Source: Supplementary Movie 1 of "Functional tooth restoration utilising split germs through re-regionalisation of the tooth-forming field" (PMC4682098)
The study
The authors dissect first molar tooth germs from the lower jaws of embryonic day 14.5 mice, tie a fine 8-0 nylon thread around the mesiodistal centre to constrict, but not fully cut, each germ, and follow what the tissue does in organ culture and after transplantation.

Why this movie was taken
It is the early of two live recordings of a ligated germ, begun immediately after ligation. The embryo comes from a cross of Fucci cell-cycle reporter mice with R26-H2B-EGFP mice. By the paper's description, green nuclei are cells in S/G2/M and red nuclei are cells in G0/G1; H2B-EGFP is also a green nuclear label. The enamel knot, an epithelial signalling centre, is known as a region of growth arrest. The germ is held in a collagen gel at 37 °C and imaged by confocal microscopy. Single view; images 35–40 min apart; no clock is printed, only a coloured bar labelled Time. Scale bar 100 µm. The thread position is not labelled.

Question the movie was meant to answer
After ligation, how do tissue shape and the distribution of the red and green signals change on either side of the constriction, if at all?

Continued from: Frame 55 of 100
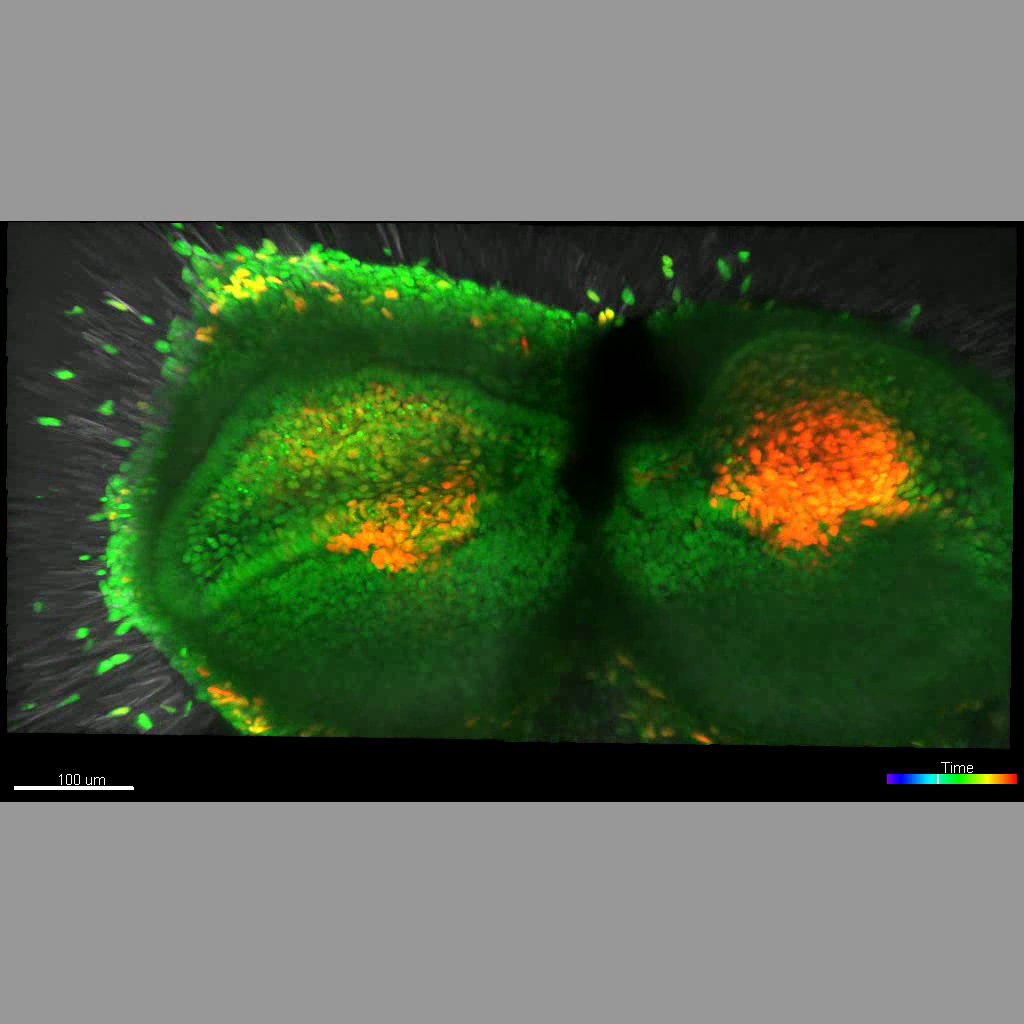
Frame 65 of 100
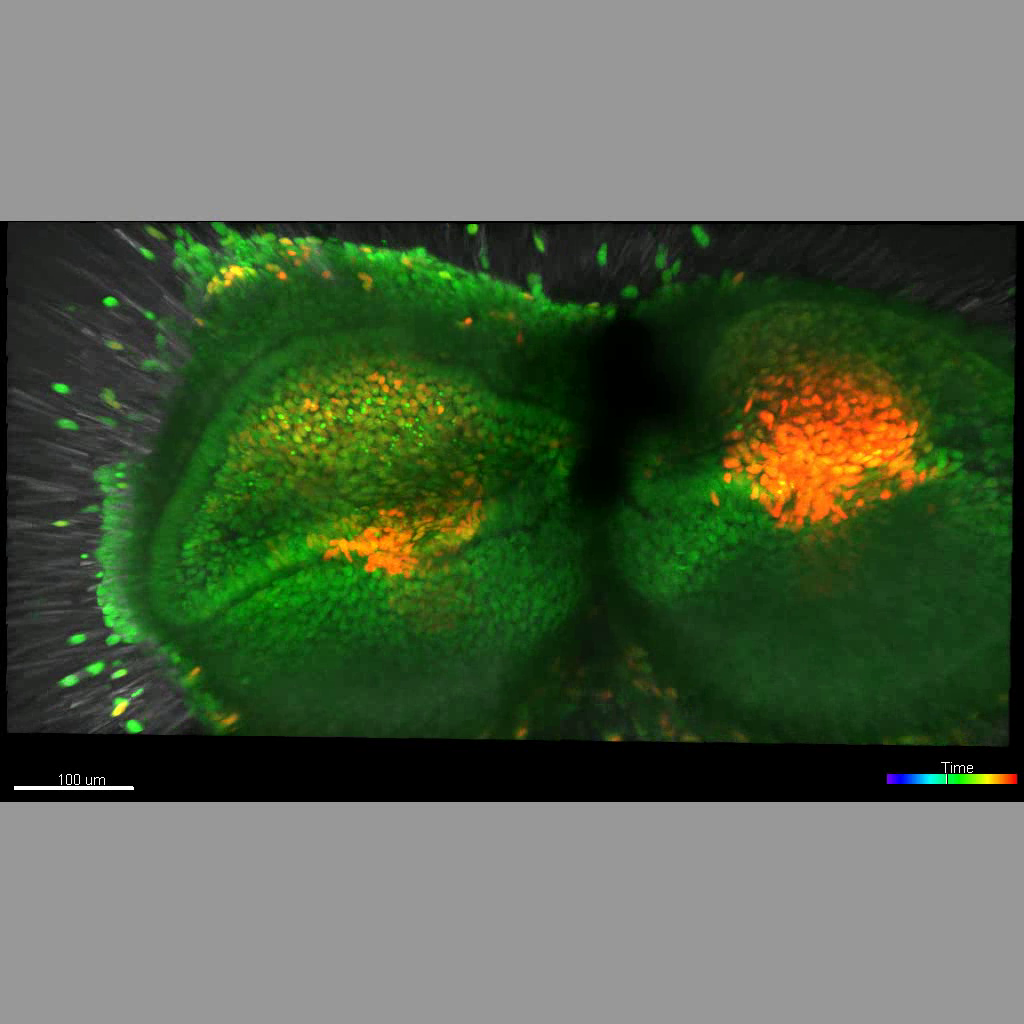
A G0/G1 patch begins to show below the knot-like group of each half, in the region of the dental papilla. Over about 6–6.5 h, a faint patch gradually emerges just across the epithelial border in the larger lobe, with a weaker one below the smaller lobe's group. Matching positions could mean that both centres are slowing the adjacent mesenchyme, but deeper knot cells seen through the tissue would give the same blurred haze, and no signal is measured here.

The larger lobe's arrested group flattens along the inner epithelium, while its looser extension toward the waist thins slightly. The epithelium beside it forms a sharper boundary with the papilla and remains nearly reporter-free. Above it, stellate reticulum nuclei become more distinct and many more carry reporter, so cycle exit there is continuing.

The smaller lobe's group stays on its papilla, and the two rise together: the epithelial border moves outward with the group as the tissue below it deepens. Papilla growth probably lifts the epithelium, though tilting of the germ would look similar. The group keeps its area while its upper nuclei space out, which favours growth and loosening over clearance of the knot.

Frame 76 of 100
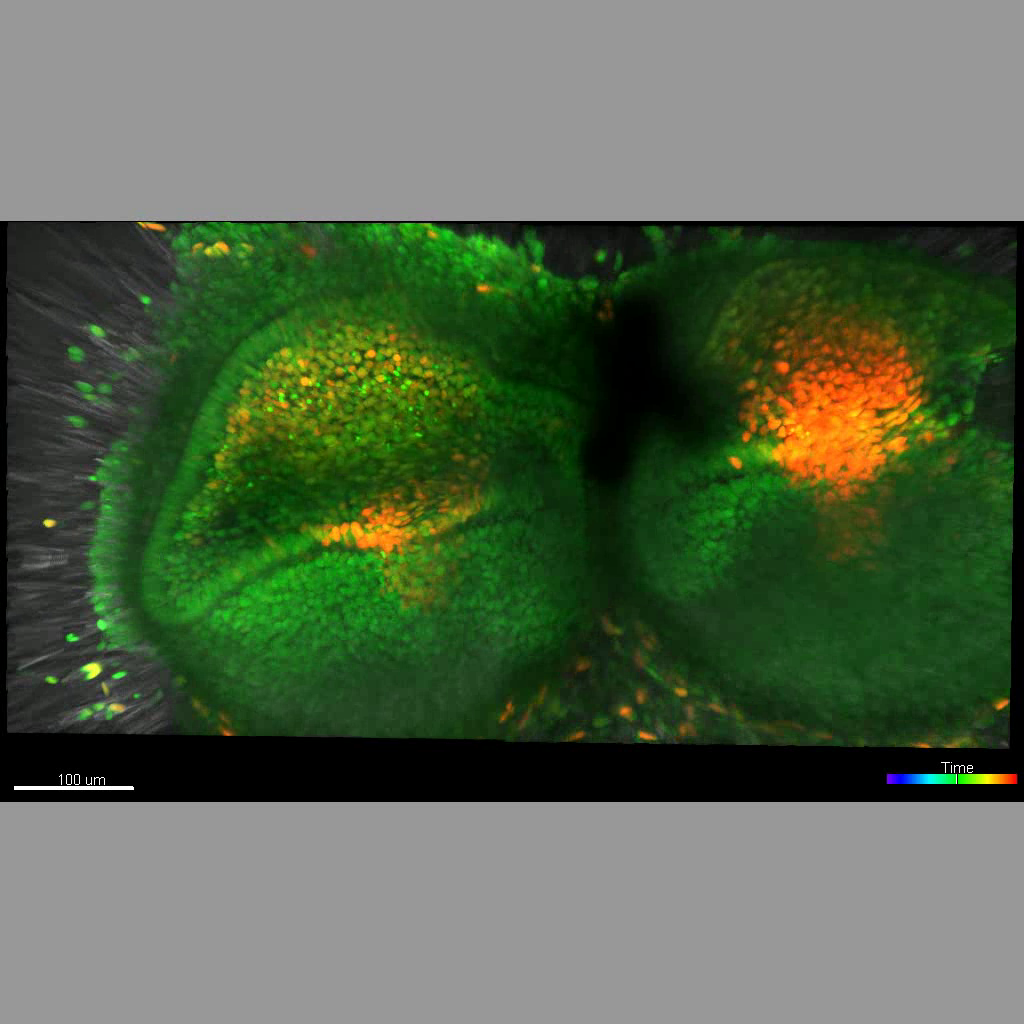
Each half now looks more like a separate tooth germ, with its own papilla beneath its arrested group. Over about 6.5–7 h, the papillae become rounder toward the ligature, and more spindle-shaped G0/G1 cells line the wedge between them, following their margins. These are probably follicle mesenchyme wrapping each half, though the explant's deeper connections are not visible.

Below both arrested groups, the patch over the papilla strengthens gradually and shows individual reporter-positive nuclei. In the larger lobe these nuclei do not coincide with the sharply seen papilla nuclei, whereas reporter and H2B-EGFP coincide well in the epithelial group and stellate reticulum. Many of them therefore probably lie at another depth and may be knot cells seen through the papilla. In the smaller lobe the papilla is too blurred to decide.

The larger lobe's epithelial group stays compact while its extension toward the waist fades, and the rim at the free end, probably a cervical loop, bulges outward almost reporter-free. Stellate reticulum gains more G0/G1 cells, as expected of differentiation. The smaller lobe's group keeps moving outward with its epithelium and tapers toward the papilla, but shows no wholesale clearance.

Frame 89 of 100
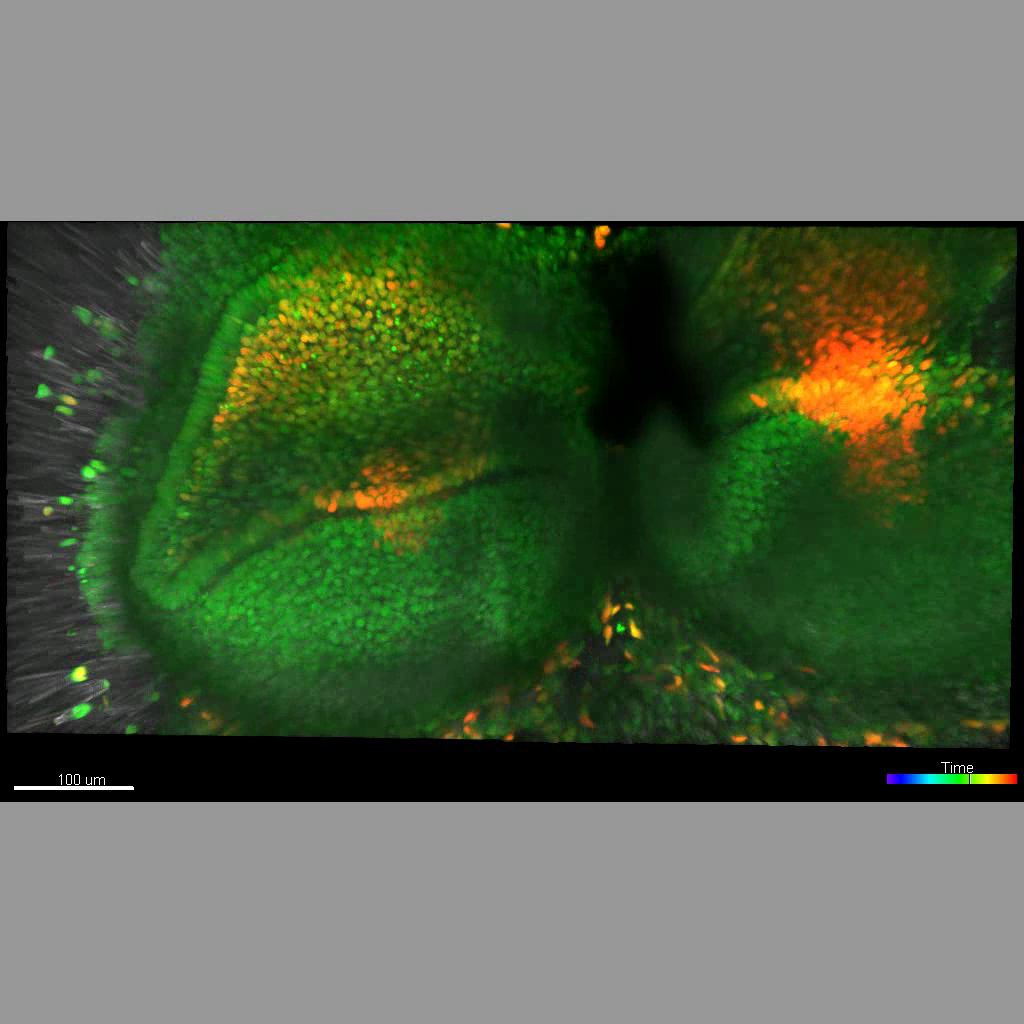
The smaller lobe's arrested group is separating into two parts, and now resembles the arrangement in the larger lobe. Over about 7.5–8.5 h, its dense G0/G1 core gradually flattens into a band against the inner epithelium, while the cells above disperse into dimmer, spaced nuclei, probably stellate reticulum. The rounded cluster I followed earlier was therefore probably not all knot. In unligated germs, growth of the surrounding epithelium is thought to squeeze and flatten the knot (PMC5010284), which could also act here. The lobe's epithelium keeps rising away from the papilla's base and the ligature, so some of this could be a change in the plane viewed.

The G0/G1 patch below the smaller lobe's group strengthens clearly while H2B-EGFP there stays level, so a shift in focus alone is an unlikely cause; its depth is still unknown. The larger lobe's patch persists.

In the larger lobe, the inner epithelium and its border with the papilla extend more clearly toward the thread. The arrested group keeps its place on that rising epithelium but shrinks and dims, with looser positive cells just inside it. In the stellate reticulum, reporter stops rising overall and concentrates beside the outer epithelium.

Spindle-shaped cells, many in G0/G1, increase in the wedge, and bright ones gather at its apex between the papillae. They may be moving in, or the papillae may be parting around them.

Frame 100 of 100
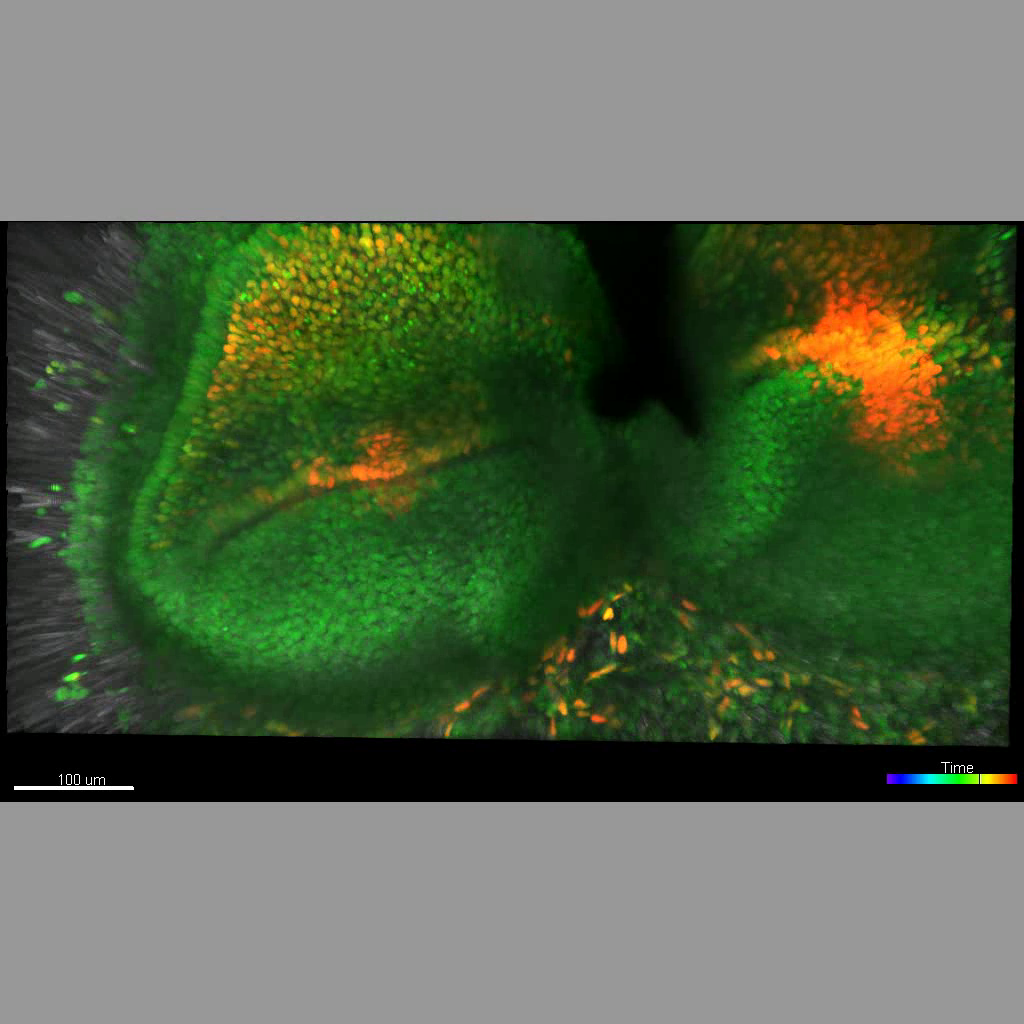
The G0/G1 patch over the smaller lobe's papilla deepens, while both epithelial centres persist. Over about 6.5–7 h, this patch gradually brightens, fills with distinct nuclei and almost merges with the band above, while H2B-EGFP there barely changes. Cells are therefore probably accumulating reporter, but the papilla's own nuclei are blurred at this spot, so mesenchyme leaving the cycle next to a signalling centre cannot be told from deeper knot cells. In other cultured germs, growth arrest appeared only briefly in mesenchyme facing the epithelium, before the knot formed (PMC5010284). The papilla's flank toward the thread stays dense and nearly reporter-free, so any arrest remains local.

The larger lobe's group holds its place on the inner epithelium, but the patch below it dims and shortens, and its nuclei still do not coincide with the papilla's. The inner epithelium near the free end blurs too, so that tissue is probably leaving the plane.

Spindle-shaped G0/G1 cells keep rearranging as the wedge widens, but its apex barely advances, so the papillae may simply be drawing away.

After roughly 60 h, each side of the ligature holds a cap-like epithelium and papilla around its own arrested group. This supports a divided tooth field, but does not prove two working knots or full separation.

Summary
In a cap-stage molar, an arrested enamel knot normally signals while surrounding epithelium and papilla grow, shaping the crown. After ligation, G0/G1 reporter was faint in the smaller lobe at frame 1 and formed a dense cluster by frame 12 (about 7 h), probably an inherited part of the original knot. In the larger lobe, a tiny smudge became a distinct group by frame 18 (10–11 h) and broadened by frame 44 (25–29 h). Both groups lay against the inner epithelium and persisted.

Reporter-poor epithelium and papilla expanded around them, and the initial mesenchymal notch disappeared by frame 44. From about frame 65 (37–43 h), a G0/G1 patch also appeared over the papilla below each group, at a depth the view does not settle, while the larger lobe's stellate reticulum gained G0/G1 cells. By frame 89 (51–59 h), the smaller lobe's cluster had separated into a dense band and looser cells. At frame 100 (58–66 h), each side resembled a small cap with its own papilla, flanking a wedge of spindle-shaped cells.

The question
The movie answers it partly. Shape changes clearly: two squeezed lobes (frame 1) become two cap-like units (frames 65–100). G0/G1 cells change from scattered cells and one faint patch to a compact epithelial group on each side (frames 18 and 44), later joined by stellate reticulum and by a patch below each group. Nuclei around the groups keep the green label but little G0/G1 reporter, consistent with cycling; H2B-EGFP prevents reading that label as proliferation. Improving focus, drift and tissue leaving the field limit measurement. The movie does not establish whether the second group is new or a fragment, whether either signals, or whether the halves are fully separate.

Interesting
1. The arrested group's size does not follow lobe size: the larger lobe, about 1.3 times larger in outline at the start, has the smaller, later group. Its reporter reached half its plateau roughly 6 h after the other's, and at frame 44 its dense area was about one seventh (roughly 1,600 against 12,500 µm²). Unequal inheritance of knot cells or delayed induction could explain it. I am fairly sure of the size difference in this view, less sure of the delay because that epithelium was at first out of focus, and unsure of the cause. Test: Shh-CreER lineage labelling before ligation, with three-dimensional counts and Shh/Fgf4 in situ.

2. A G0/G1 patch appears over the papilla below each group (frames 65–100). Knot signals might locally slow mesenchyme, but in the larger lobe the positive nuclei do not coincide with the sharply seen papilla nuclei after about frame 72. Deeper knot cells seen through the papilla are therefore at least as likely. The second recording, begun after 2.5 days in culture, shows mostly reporter-free papillae under bright epithelial groups. Confidence in mesenchymal arrest is low. Test: optical sections with epithelial markers, EdU and p21 staining, then knot ablation or signal inhibition.

3. Rim cells of both lobes gain G0/G1 reporter within about 7–9 h (peak frames 12–15), then lose much of it by frame 44, first in the smaller lobe and last along the mesenchymal margins. This may be a pause after dissection followed by cycle re-entry; excess proliferation has been seen at cut surfaces of other cultured germs (PMC5010284). I am confident of the signal change in the larger lobe, where the nuclear label largely persists through the main fall. I am less sure in the smaller lobe, where it dims too, and of the meaning, since cells may turn over. Test: track single cells with EdU pulses and death markers in unligated controls.

